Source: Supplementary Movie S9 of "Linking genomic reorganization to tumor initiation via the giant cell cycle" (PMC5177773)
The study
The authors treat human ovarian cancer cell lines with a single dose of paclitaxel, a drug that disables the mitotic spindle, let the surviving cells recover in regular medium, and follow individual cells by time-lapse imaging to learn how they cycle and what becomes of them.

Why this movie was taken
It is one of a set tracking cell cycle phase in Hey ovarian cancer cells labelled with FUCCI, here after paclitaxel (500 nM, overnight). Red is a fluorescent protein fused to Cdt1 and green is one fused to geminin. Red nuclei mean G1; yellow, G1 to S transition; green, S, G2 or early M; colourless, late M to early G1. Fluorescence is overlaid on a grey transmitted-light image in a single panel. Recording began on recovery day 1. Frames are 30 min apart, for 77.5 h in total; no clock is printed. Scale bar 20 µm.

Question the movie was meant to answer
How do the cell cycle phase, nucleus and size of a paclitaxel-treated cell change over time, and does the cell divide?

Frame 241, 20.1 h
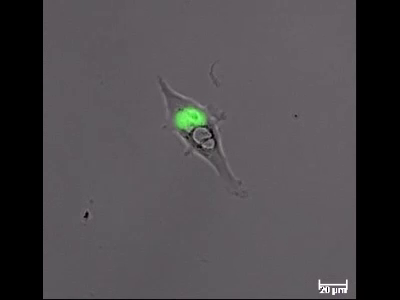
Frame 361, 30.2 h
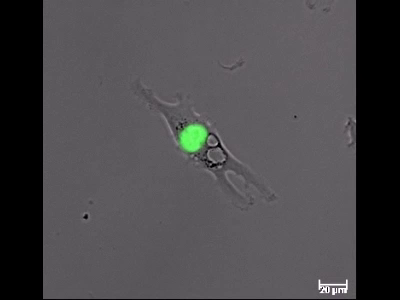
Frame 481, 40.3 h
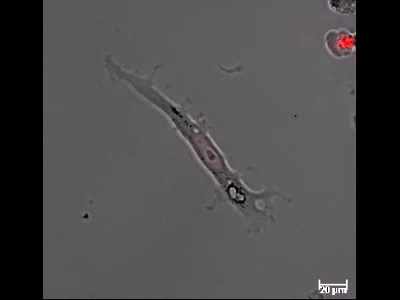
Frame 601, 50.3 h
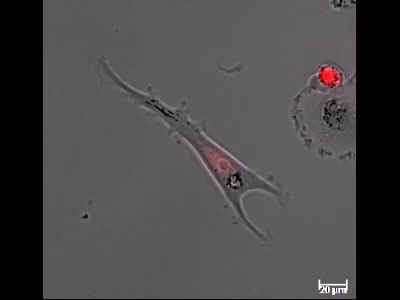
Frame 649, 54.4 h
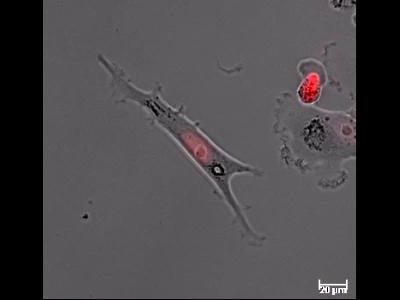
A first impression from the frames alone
Geminin reporter is lost inside one intact nucleus over about 2.5 h, with no rounding or division, and a G1-like state follows. Geminin is still full at about 31.7 h, about half by 33.2 h and almost gone by 34.2 h. The cell stays spread throughout, the nuclear outline persists and faint Cdt1 reporter returns. A mitotic exit normally disperses geminin through a rounded cell and destroys it within minutes. The slow loss inside the nucleus points to APC/C-Cdh1 reactivating from G2, so the cell would skip mitosis rather than slip through it. This happens more than 30 h into recovery, so the drug's effect on the cycle need not be limited to one failed mitosis during exposure. About 53 h separate the two geminin onsets (about 8 and 61.5 h), a very slow endocycle. Skipping mitosis after damage is known in other cells; the cause here is inference.

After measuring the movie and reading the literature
Drug-treated cancer cell skips division and restarts cycle
One paclitaxel-surviving ovarian cancer cell lost its S/G2 marker inside an intact-looking nucleus over about 2.5 hours without rounding up or dividing, then slowly entered a G1-like state and began a second round, as the source paper already says in outline.

What cannot be tested comes first. This movie has no chromatin, envelope or spindle marker, images are 30 min apart, and neither DNA content nor Cdh1 was measured in the cell. The account below is for one cell.

The cell survives paclitaxel spread out, with a single nucleus. Its geminin reporter holds a plateau until 31.6 h, then falls from 133 to 8 units by 34.1 h, half gone near 33 h. Six independent images show the fall. Background and focus are steady and the reporter later recovers, so this is not bleaching.

The cell never rounds, the same irregular nucleolus can be followed through 33.6-37 h, and no green spills out. In untreated S8 the spill is obvious, a ball-shaped cell follows, and the last green goes within 15 min.

Slow loss with the nuclear pattern kept occurs in three other treated cells: two in S12 (2.5 and 3.5 h) and one in S10 (12-13.6 h), making 4 of 4. In 6 of 6 exits with rounding or nuclear rearrangement (S8, S13 three times, S11, S10 first event) the final drop took one image interval. Some measurements blur this. Three of those six dimmed for 1-3 h first; one S12 cell kept about 10% of its green in the cytoplasm; the other S12 cell began from a low peak; and S10 and S12 lack transmitted light.

I conclude that this one cell bypassed mitosis (about 92%). A closed, aborted attempt is not excluded. APC/C-Cdh1 is the natural agent, as in U2OS bypass, but that is inference. Exit from G2 rather than S is also inference: the nucleus had grown only about 1.2-fold by then, and about 2-fold by the end against the paper's 4-fold, with threshold-dependent outlines. Whether this followed an earlier failed mitosis, or whether drug remained, cannot be told.

The biology is already in print. The source text says this movie shows two rounds of replication in the absence of mitosis, its schematic draws the bypass, and its timing panel crosses out M with long phases. Similar FUCCI bypass was published for etoposide, and slow, variable, Cdh1-dependent loss for replication stress. Figures 1, 4 and S1 add population data only. What remains is the decay time in four cells and a correction: Figure 3C labels this event 'Early M' and 'Later M', although the images at those times show a spread cell whose nucleus looks interphase once the green fades. The finding is real but ordinary.

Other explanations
1. Slippage or brief endomitosis with envelope breakdown between images (about 0.04): predicts cytoplasmic green, rounding and nucleolar loss. None seen in S9, though the same views show spill and rounding in S8 and rounding in S13.
2. Closed mitosis-like attempt or reversed prophase within an intact envelope (about 0.04): not excluded without a chromatin marker; nucleolar contrast is hidden at about 26-31 h, where green saturates. Slow dimming before the abrupt step in three mitotic exits shows that slow decline alone does not exclude mitosis.
3. Bleaching, focus or display change (<0.01): plateau then fall, sharp structures, constant background, later recovery.
4. Permanent exit from G2 into senescence: not the final state, since green returns at about 62 h.
5. As to mechanism, stopped synthesis or other proteolysis rather than APC/C (about 0.2): the loss accelerates (log change per 30 min -0.17 to -1.8), which suits a switch-on of degradation but does not identify the ligase.
6. Exit from S rather than G2 (the paper's route a): open.

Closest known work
Nearest: PMC5177773 (opened), the source: same cell, same claim of endoreplication without mitosis; lacks decay kinetics and labels the frames as M.
Nearest outside it: PMC7619399 (opened): FUCCI plus H2B in U2OS with cyclin E or aphidicolin; geminin degraded with no condensation or leakage; needs Cdh1; p53, p21 and Wee1 implicated; G2-to-G1 transit 'varied widely'. Same behaviour, different cause and line.
PMC3277280 (opened): etoposide-treated NMuMG FUCCI2 cells go green to red with no M-phase features; mostly one round.
PMC5418196 (opened): APC/C-Cdh1 exit from G2 after damage, ending in senescence, not re-cycling.
PMC9957731 (opened): FUCCI ovarian giant cells in organoids; a seven-nucleated cell bypasses endomitosis.
PMC4979019 (abstract only): mitosis skipping and senescence.
Left as new: only the decay times in 4 paclitaxel-recovering cells and the figure-label mismatch.

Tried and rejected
Bleaching, focus, spliced frames and channel gain rejected. Cytoplasmic spill sought and not found in S9, with S8 as visible positive case; also sought in S12 and S10, no rise found, but a steady cytoplasmic pool exists in the S12 left cell. 
The idea that every mitotic loss is abrupt throughout was rejected: three dimmed for 1-3 h first. An earlier draft gave about 15 h for S10; corrected to 12-13.6 h.
The fixed S8 disc mis-centres at frames 54-55 because the cell moves, so only later frames are used. Nuclear area at 34.5-39 h is unreliable because faint red leaks in the segmentation. The final outline in a check is clipped. The source text was opened early, before the other movies, so the requested order was not strictly kept.

